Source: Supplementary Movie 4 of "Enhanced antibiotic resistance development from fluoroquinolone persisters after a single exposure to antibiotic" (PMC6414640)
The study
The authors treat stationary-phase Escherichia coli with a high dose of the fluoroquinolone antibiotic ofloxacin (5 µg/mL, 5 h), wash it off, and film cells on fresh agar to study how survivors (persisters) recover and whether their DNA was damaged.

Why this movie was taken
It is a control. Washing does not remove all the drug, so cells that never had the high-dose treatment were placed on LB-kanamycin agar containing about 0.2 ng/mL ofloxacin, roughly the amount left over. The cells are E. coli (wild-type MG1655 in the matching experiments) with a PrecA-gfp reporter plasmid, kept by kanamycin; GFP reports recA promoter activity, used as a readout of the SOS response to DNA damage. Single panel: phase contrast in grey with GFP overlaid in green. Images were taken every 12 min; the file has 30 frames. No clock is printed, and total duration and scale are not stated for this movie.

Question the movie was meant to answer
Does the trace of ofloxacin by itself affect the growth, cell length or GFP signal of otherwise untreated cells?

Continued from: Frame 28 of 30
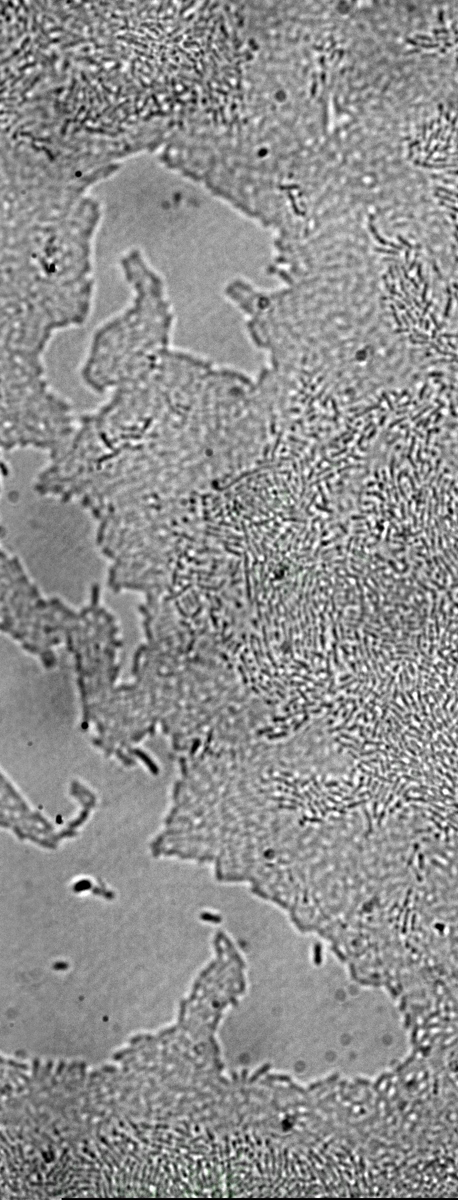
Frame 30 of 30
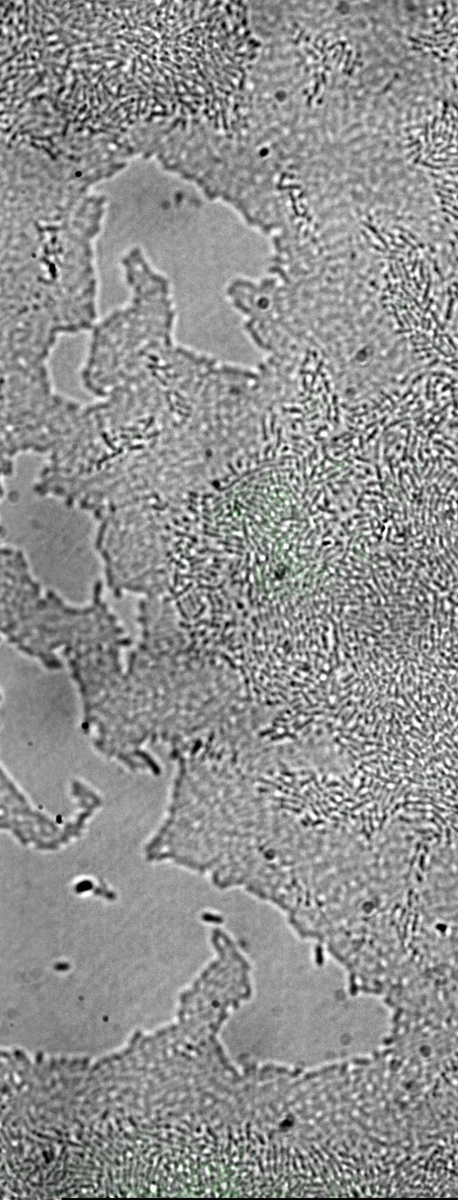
The colonies keep thickening while their thin margins advance more slowly, so growth continues nearly six hours into the movie but sideways spread is waning. Open agar shrinks about half as much as in the previous 24 minutes while upper-layer cover increases, which fits growth diverted upward, perhaps with some slowing as nutrients run down. Several small upper-layer groups enlarge, including those near the upper gap. Margin cells narrow the lower gap, and by the end the left-hand sheet touches the peninsula, pinching off a side pocket.

The PrecA-gfp haze strengthens at both intervals in the central cluster and lower colony, several-fold in the centre, yet remains diffuse and nearly absent from thin sheets on the same agar. It is not a simple count of layers, because the upper colony stays dark and the layered sheet to the right of centre is only faint. Basal GFP accumulating as older, crowded cells slow down, modified by uneven illumination, fits better than drug-induced SOS, though local induction is not excluded.

Several isolated rods remain inert as the sheets approach, their viability unknown. Overall, the trace ofloxacin does not prevent regrowth, cause widespread filamentation or visibly induce PrecA-gfp across the population. A small effect on lag, growth rate or division in a few cells cannot be excluded.

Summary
Stationary-phase E. coli resume growth on fresh agar, rebuild biomass, and then alternate elongation with septation. SOS induction would be expected to raise PrecA-gfp and, through SulA, delay division. Rods lengthen unevenly over the first 48 min, and many have divided by 96 min. By 132 min lineages are dividing repeatedly, and long rods are splitting, so much of their length was pre-division growth. PrecA-gfp makes one transient pulse: it dips over the first 24 min, rises in perhaps a quarter of cells to a peak around 96–108 min, and collapses to near background by 180 min, in non-growing cells too, so dilution is only part of the cause. From about 204 min microcolonies buckle and merge. Dark upper-layer profiles appear by 228 min and form clear second layers by 252 min, probably because growth pressure squeezes cells off the agar. From about 312 min a diffuse GFP haze appears over some stacked cells and strengthens until 348 min, while thin margins advance more slowly. One rod lengthens without visible division to about twice the usual first-division length. Several short rods never visibly grow; they may be dormant or dead.

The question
Largely no: the trace ofloxacin does not by itself visibly change the population's behaviour. Cells elongate by frame 5, divide by frame 9 and form sheets by frame 18. It causes no widespread filamentation: most long rods divide (frames 12–18), a GFP-positive rod divides late after reaching nearly twice the usual length (frame 18), and a late bent rod segments by frame 25. One rod that was GFP-positive when short is a probable filament (frames 18–26); packed interiors hide other lengths. The early GFP pulse is not specific to the drug, because the drug-free companion movie shows the same rise and fall, with scattered bright, slow rods. In the companion movie of cells given the high dose, by contrast, GFP climbs for hours in cells that become long filaments. The drug-free cells divided and peaked somewhat earlier, and their total area grew somewhat faster, but with one movie of each, and different scale and inert fractions, a small effect on lag or growth rate can neither be claimed nor excluded.

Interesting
First, lag exit varies widely: some rods divide by 96 min, the bent rod only around 290 min, and others never grow. Drug-free E. coli do this too, and delayed cells have been linked to damage accumulated in stationary phase (PMC8858994). The spread is clear here, its cause unknown. Viability dyes and an ATP or aggregate reporter, with and without drug, could separate dormancy, damage and death.

Second, PrecA-gfp rises as cells wake, even in a tiny cell that hardly grows, and several GFP-positive rods divide late: one after becoming very long, one not visibly at all. In earlier drug-free work PrecA-gfp increases were not strongly correlated with regrowth delay (PMC8858994), so brightness may mark waking rather than damage, and the long rods may be rare spontaneous SOS. I am sure of the pulse, unsure of the link to delay. Single-cell tracking with a constitutive second reporter and a lexA(Ind−) strain, with and without trace drug, would test it.

Third, layering starts in crowded interiors and later appears near free edges, as expected from mechanical pressure (PMC4208374). The late GFP haze is less simple: it grows in the central and lower colonies but is missing from an equally layered upper one. Slowed growth, inheritance from bright founders or uneven illumination could contribute; I am confident of the layering, less so of the haze's cause. Confocal imaging with flat-field correction and GFP normalised to cell volume would help.

